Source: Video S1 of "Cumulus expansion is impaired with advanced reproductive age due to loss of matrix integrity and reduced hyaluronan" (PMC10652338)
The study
The authors compare cumulus–oocyte complexes (COCs, an oocyte surrounded by cumulus cells) from reproductively young (6–12 weeks) and old (14–17 months) mice, mostly of the CB6F1 strain. Mice were primed with PMSG, and COCs were taken from antral follicles and matured in vitro in medium with serum and EGF after washing out milrinone, which holds oocytes in meiotic arrest.

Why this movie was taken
It is part of the time-lapse series following single COCs in a closed incubator (EmbryoScope+). Transmitted low-intensity red LED light, no fluorescent marker; images were taken every 10 min at 11 focal planes, for up to 16 h. Two panels, each one COC in a round microwell about 250 µm across. The panels are probably young (left) and old (right), but no label in the frames confirms this. The strain is not stated for this movie. Partly cropped numbers at the lower edges appear to be well number (14) and hours (0 to about 15). No scale bar.

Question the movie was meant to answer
How does the cumulus layer behave over time during maturation in culture, and does this differ between young and old mice?

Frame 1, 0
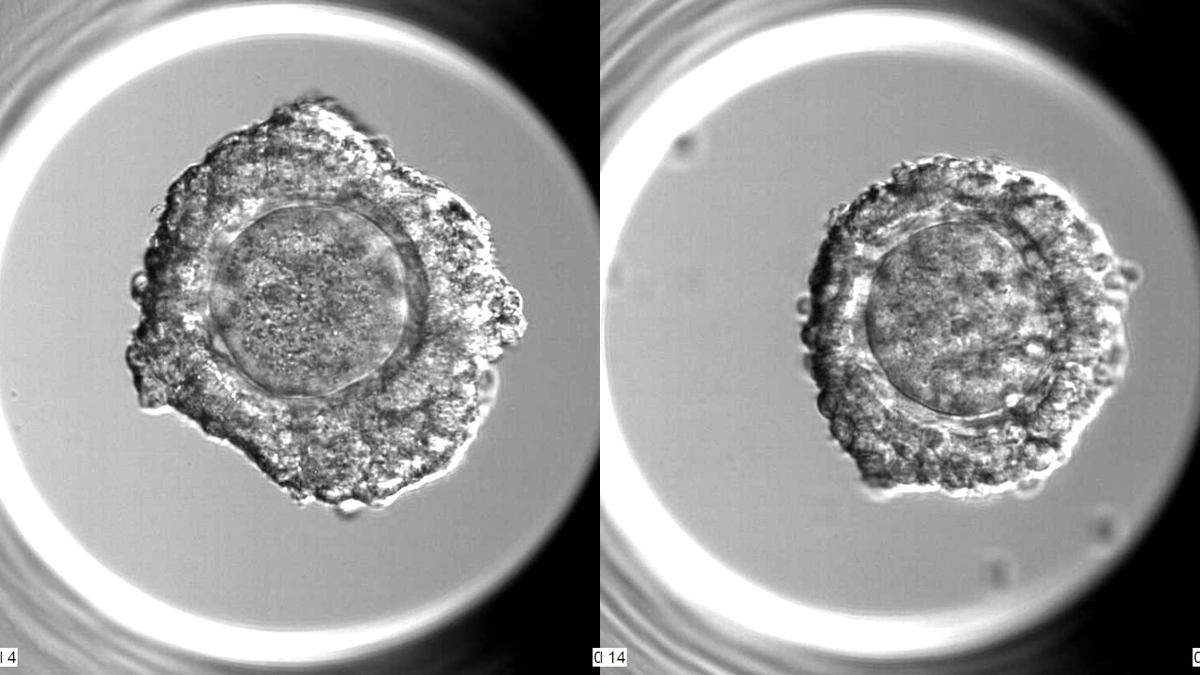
Each cumulus–oocyte complex is a single oocyte in its zona pellucida, wrapped in somatic cumulus cells. Those cells normally reach through the zona with thin projections ending in gap junctions on the oocyte, passing it nutrients and signals that help hold meiosis. With milrinone gone, the oocyte's PDE3A can break down cAMP and meiosis can resume. Meanwhile EGF, standing in for the EGF-like factors released after the LH surge, should drive the cumulus cells to make hyaluronan through HAS2; serum supplies the inter-alpha-inhibitor heavy chains that crosslink it. The swelling matrix normally pushes the cells apart, which in vivo aids ovulation and fertilization. The experiment asks how this layer behaves over hours, and whether age alters it.

At clock 0 both complexes are still compact: their cumulus cells sit tightly packed against the zona, with a sharp outer border and only a few rounded cells at the edge, so little or no expansion has begun. The complex on the left, probably from a young mouse, carries a thicker, more uneven cumulus coat than the probably old one, so they start with different amounts of cumulus. Cumulus cells overlie both oocytes. Inside the left oocyte a smooth round body, about a tenth of the oocyte's width, could be the nucleolus of an intact germinal vesicle, but I cannot trace a nuclear envelope, so meiotic stage stays uncertain.

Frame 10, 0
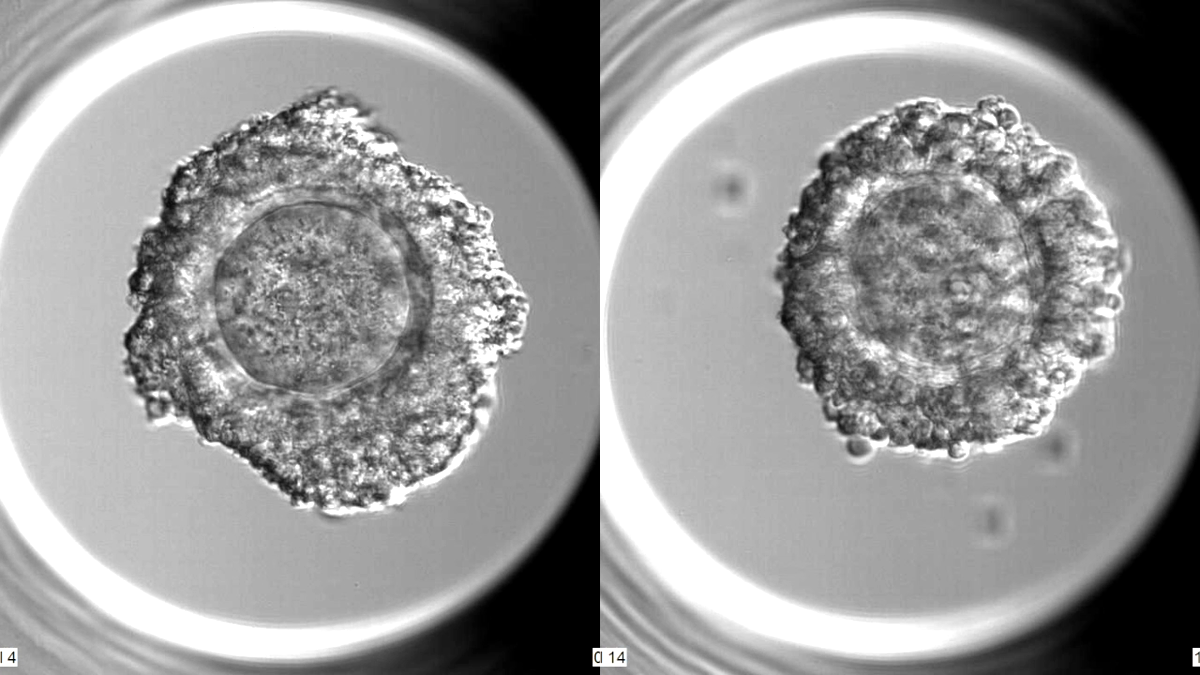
The cumulus cells are only beginning to loosen, and neither layer has expanded much in about the first half hour of recording. In the probably old complex, peripheral cells become rounder and easier to tell apart, several bulging from the border, and its outline is slightly wider. The whole complex also shifts and seems to roll or change focal level, blurring the oocyte's edge, so some of that widening may just be a different view. The probably young complex stays in place and keeps its irregular shape and dense coat, with only slightly more distinct cells at its edge.

This slow start fits what is known from other mouse COCs: EGF receptor–ERK signalling must first induce *Has2* and its partner genes, and hyaluronan then takes hours to accumulate. The early rounding probably reflects weaker adhesion and cytoskeletal change more than matrix swelling. The oocytes may already be resuming meiosis: in the same kind of incubator, germinal vesicle breakdown averages about 1 h at both ages (PMC10239409). The round body that might be the left oocyte's nucleolus fades, but focus or a changed view could do the same. No age difference in expansion can be read yet.

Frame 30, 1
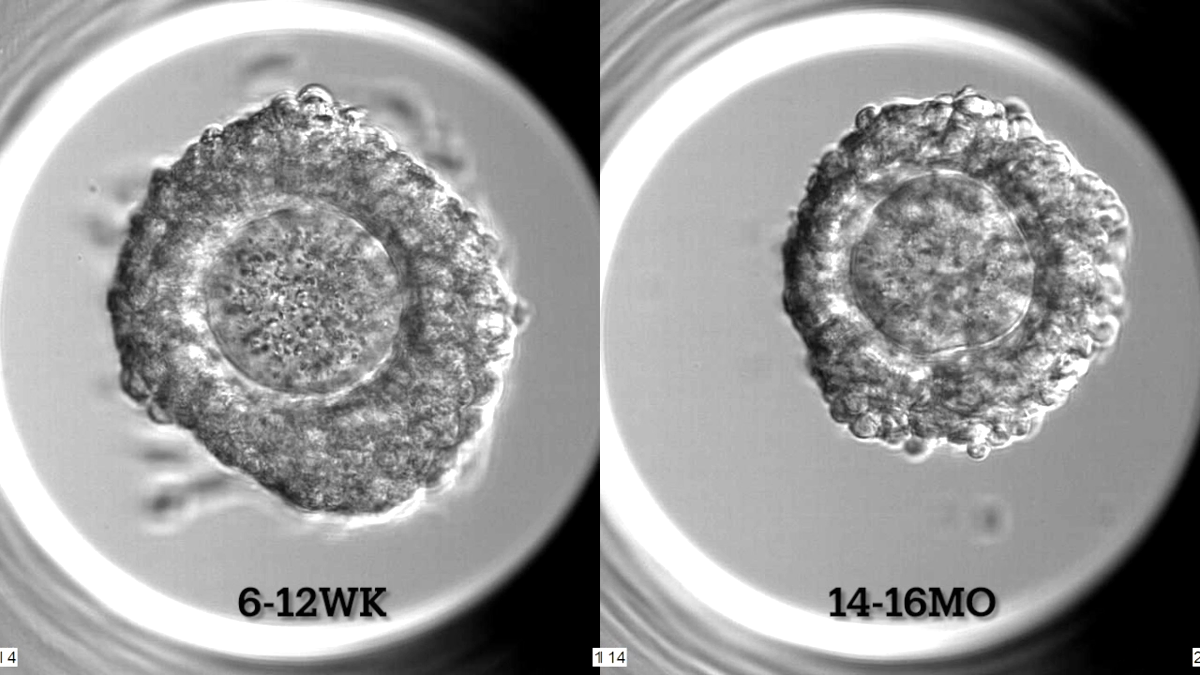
The young complex now looks as if its outermost cumulus cells are starting to move or reach outward. Blurred, elongated shapes radiate from its border late in the interval. They are probably cells or protrusions spreading on the well floor, though their fairly sudden appearance could reflect a change of focal plane that revealed them. The main cumulus coat remains compact; its outline is only slightly broader and smoother, so hyaluronan-driven swelling has barely begun, if at all. The new labels confirm the ages: 6–12 weeks (left) and 14–16 months (right).

The old complex keeps nearly the same overall size, with rounded cells bulging at its rim and no comparable outgrowth. Its oocyte shifts and shows a sharper edge, so the whole complex is probably still rolling.

In the young oocyte, cytoplasmic granules become coarser and clearer. Organelles cluster during meiotic resumption in other mouse oocytes, but a shifted focus would look similar, and I still cannot stage either nucleus.

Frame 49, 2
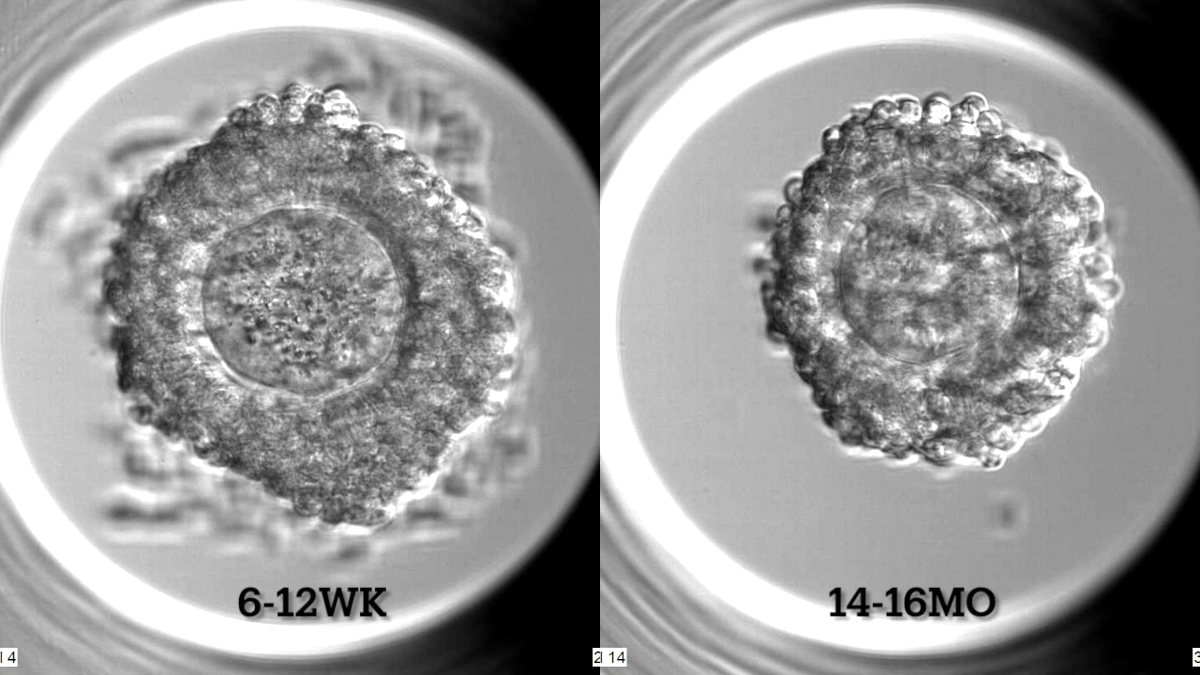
The young complex's cumulus cells keep advancing outward. The blurred, elongated shapes that began as a few patches lengthen and multiply steadily until they fringe most of its border. This gradual growth, while the oocyte's edge stays sharp, argues against my earlier worry about a sudden focus change. It favours cells attaching to the well floor, below the focal plane, and crawling out, probably helped by adhesive proteins in the serum. Mouse cumulus cells are known to become migratory near ovulation, so EGF may contribute too. The coat above the floor hardly widens, but its border becomes scalloped as rim cells round up, so the outgrowth is not yet matrix-driven expansion.

The old complex also loosens at its surface: its rim resolves into a row of rounded cells, and a small blurred patch appears on one side, perhaps its first outgrowth. Its spreading lags, though fewer cells or less floor contact could explain that as well as age. Neither oocyte's meiotic stage can be read.

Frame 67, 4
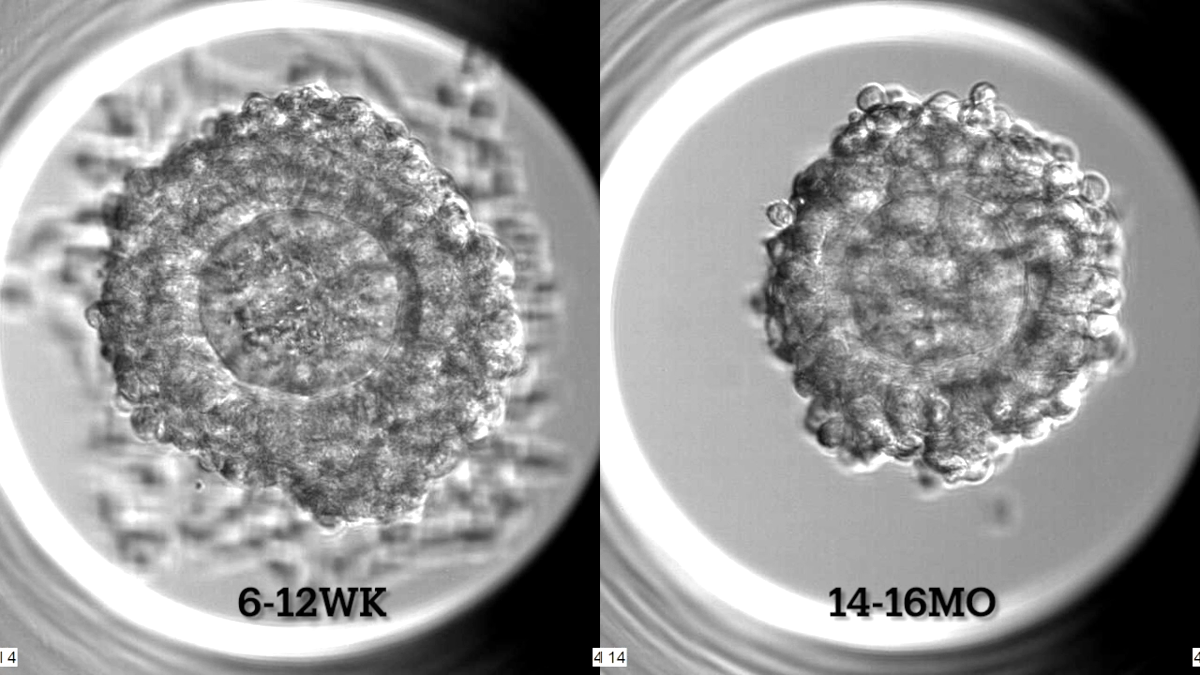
The young complex's cumulus cells keep crawling outward, and their elongated, out-of-focus shapes now reach the well wall in places. Because this fringe spreads as separate streaks while the coat above it barely widens, it still looks like migration over the floor rather than matrix swelling. The coat itself is starting to loosen: its angular outline rounds off and its texture becomes lumpier as individual cells stand out, probably as contacts weaken and the first hyaluronan accumulates between them. Fine radial streaks persist around the zona, so the innermost cells probably remain anchored to the oocyte.

The old complex loosens mainly at its surface. Several round cells now protrude almost free of the rim, and its lower border extends slightly, though continued rolling could contribute. The small patch I suggested might be its first outgrowth has not spread, which weakens that reading.

The young oocyte's granules look less crisp, perhaps from focus; neither nucleus can be staged.

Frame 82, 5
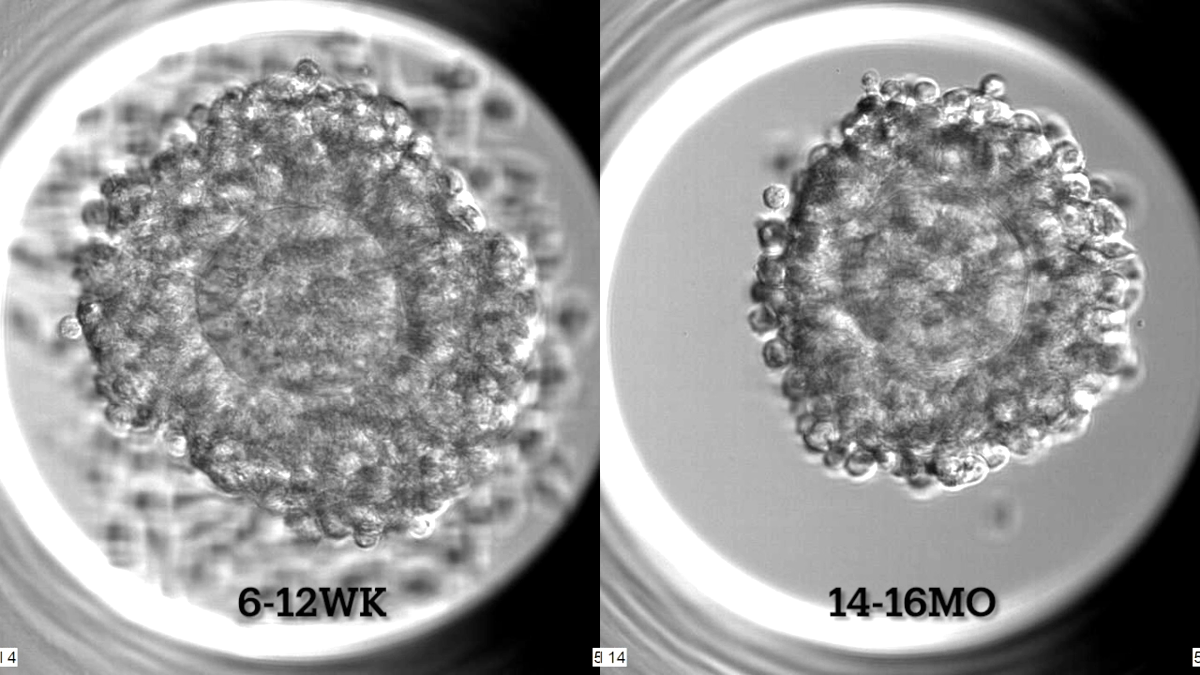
Both cumulus coats are now probably in true expansion. The young border moves outward modestly on nearly all sides while the oocyte keeps its size, so the added width lies in the coat, and rim cells stand out as separate spheres. Gradual, all-round widening fits hyaluronan accumulating between cells; in other mouse COCs, *Has2* and its partner genes are highly expressed from about 4 to 8 h (PMC10239409). Fine radial streaks still surround the zona, so the inner corona seems to loosen last. On the floor, the migrating cells spread into more separate bodies, many near the well wall.

The old complex widens at nearly the same relative pace: rounded cells stud most of its rim, blurred ones appear on both flanks, above or below focus, and cells within the coat move apart by close to 1% every ten minutes, as in the young coat. It has no floor outgrowth. The slower look of the old coat therefore comes mainly from its smaller starting size, and matrix swelling is as likely there as in the young one.

The young oocyte's granules lose contrast as its edge also fades, so focus or thicker overlying cumulus is likelier than reorganised cytoplasm.

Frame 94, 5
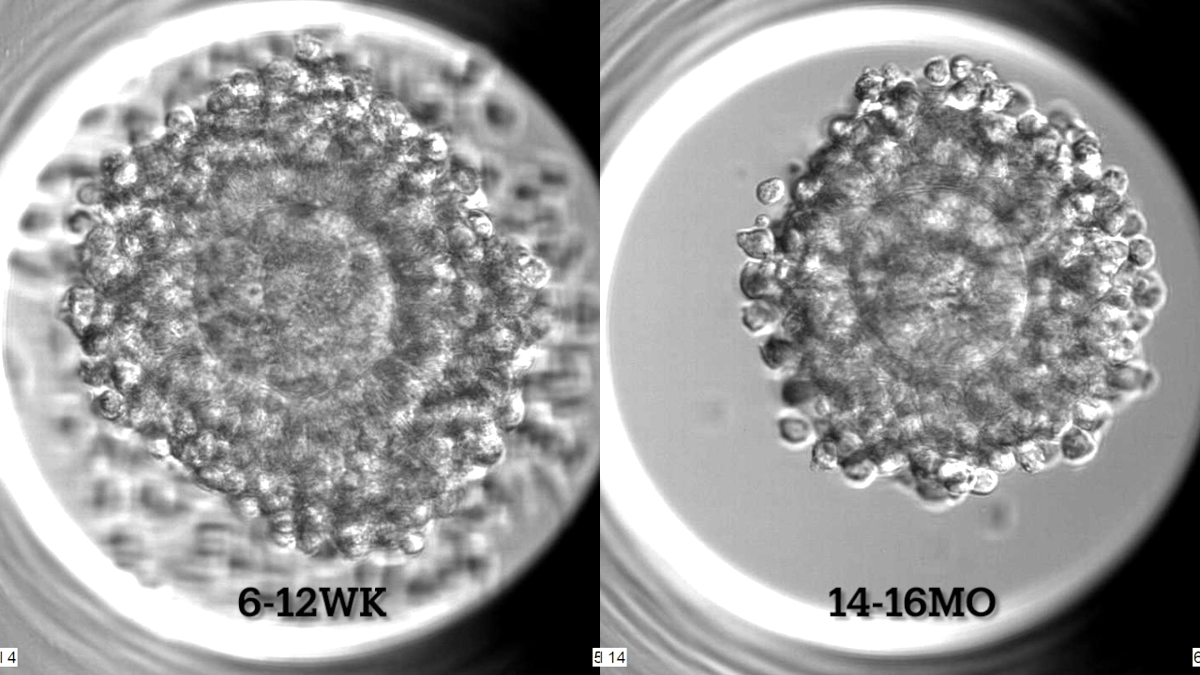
The old complex's cumulus layer keeps expanding, and its rim is now clearly loose. Its border moves outward on most sides while the oocyte stays about the same size, and rim cells separate into distinct spheres with gaps between them. They remain lined up with the complex instead of scattering. One seemingly detached cell also keeps its place beside the rim, as if held in a transparent gel. That favours hyaluronan swelling over simple loss of adhesion, though slight rolling may add to the widening. These cells can therefore probably respond to EGF at this age.

The young coat widens by a similar proportion, about 5%, and its lumpier texture now extends inward from the rim. Fine radial streaks still surround both oocytes, so the corona probably remains attached. The clearest difference is still migration: the young complex has a floor outgrowth and the old one does not. With one complex per age, that cannot be assigned to ageing. Neither nucleus can be staged.

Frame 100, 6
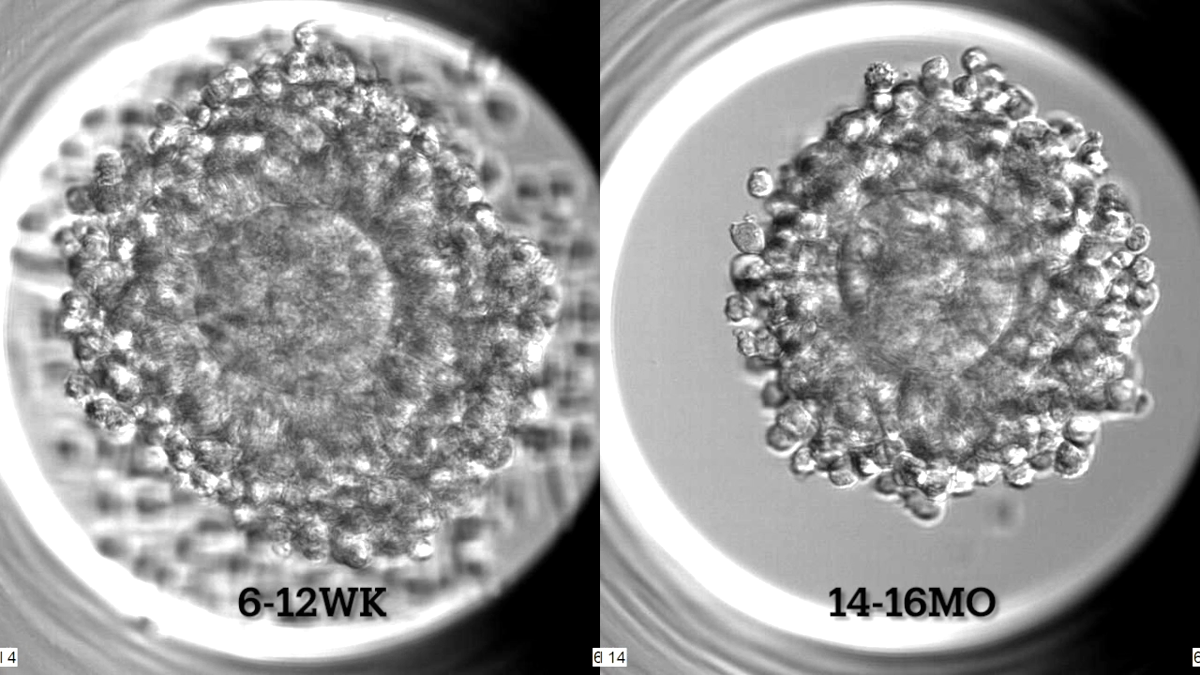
Both cumulus coats keep expanding, and the loosening now reaches beneath the rim. In the old complex, cells deeper in the coat stand out individually with gaps between them, and the lower border moves away from the oocyte. The complex and its nearly detached cell drift together, supporting my view that a transparent matrix holds that cell, though a thin cell process could also tether it. The zona's edge sharpens, so a slight roll or focus shift may exaggerate the new detail.

The young coat widens modestly on most sides, while its inner cells appear drawn into radial files around an oocyte of unchanged size. Hyaluronan swelling probably pushes outer cells outward while corona cells stay anchored at the zona, stretching the layer between. The young floor outgrowth persists with little further spread, partly because some cells had already reached the wall; the old complex still has none. Neither oocyte's meiotic stage is readable.

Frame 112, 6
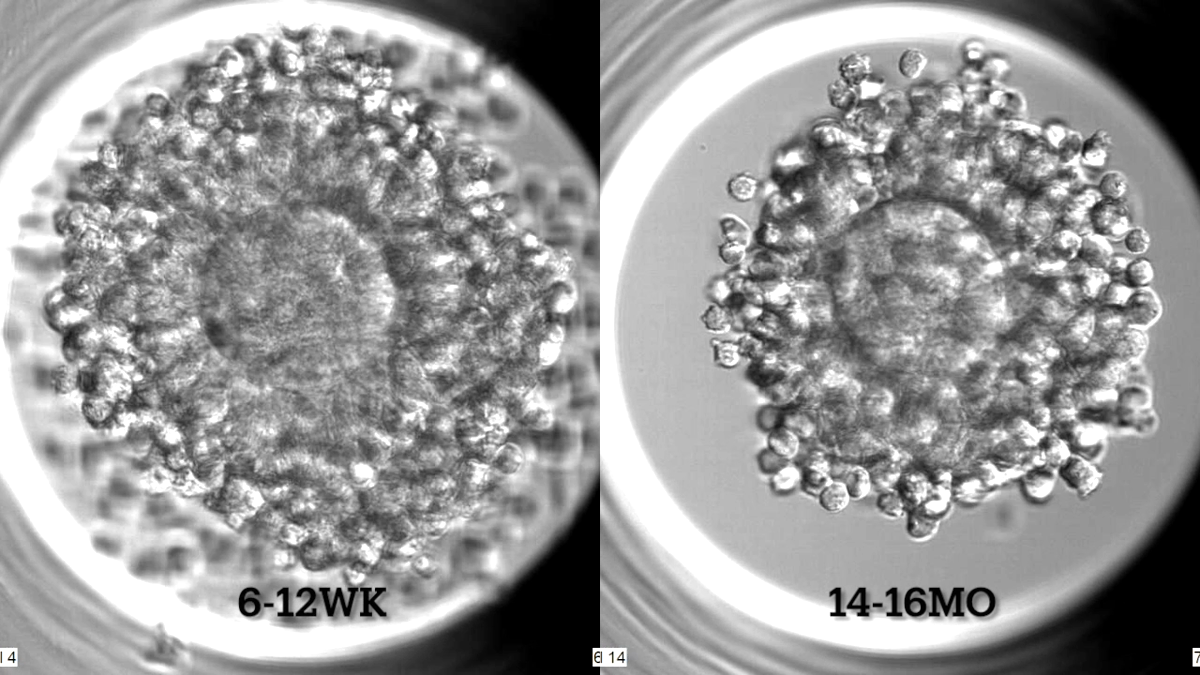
The old complex's rim cells are now separating from one another as well as from the coat. Several are lone spheres with clear medium-like gaps around them, yet they stay in a loose shell near the border. That again fits a transparent hyaluronan gel, though fine cell processes could also hold them. The rim moves outward only slightly, and the denser inner coat barely widens, so most of the loosening is still peripheral. The oocyte's edge sharpens abruptly at the end, so a roll or focus shift probably exaggerates some gaps. A few freed cells look grainy, perhaps from surface blebbing, but I cannot tell whether they are unhealthy.

The young coat continues its modest all-round widening, and its outer cells remain a thick, more continuous layer. Clearer radial files converge on the unchanged oocyte, supporting stretching between an anchored corona and swelling outer layers. Its floor cells blur further without clear new advance, probably because the focal plane sits higher. Whether the two matrices differ in cohesion is not yet readable.

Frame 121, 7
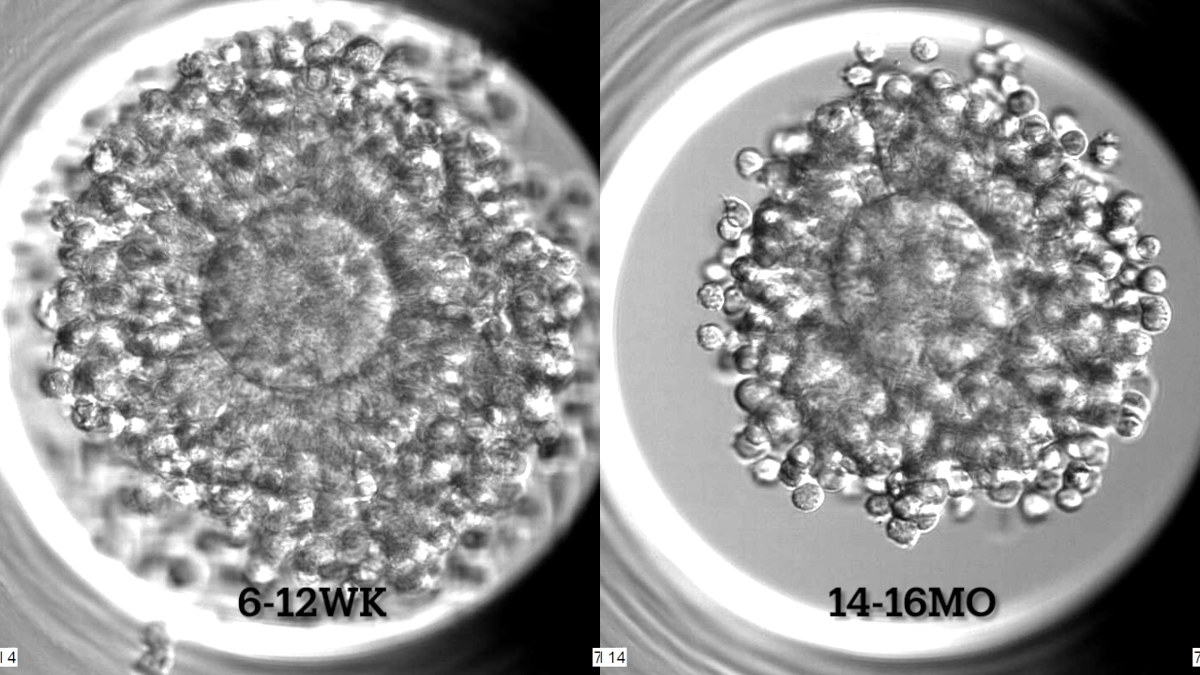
Hyaluronan swelling probably continues in both coats and now works deeper into the old one. Between the old rim and zona, the cumulus cells separate into rounded clumps, and a narrow cleft runs outward from the zona, so this coat seems to open unevenly, perhaps where cell contacts give way first. Its rim advances only slightly, and the loose outer cells drift a little outward while keeping their order, as expected if a soft matrix carries them. Several cells that looked grainy are now smooth spheres, so reversible blebbing or focus explains them better than the poor health I considered; a few remain rough.

The young coat spreads a little further, most clearly along its lower border, rounding its outline and covering some floor cells. It stays thick and continuous, with radial files still meeting the zona. Its oocyte is now outlined almost all round, through thinning cumulus or a focus shift. I see no germinal vesicle, which fits resumed meiosis but does not prove it, and no polar body.

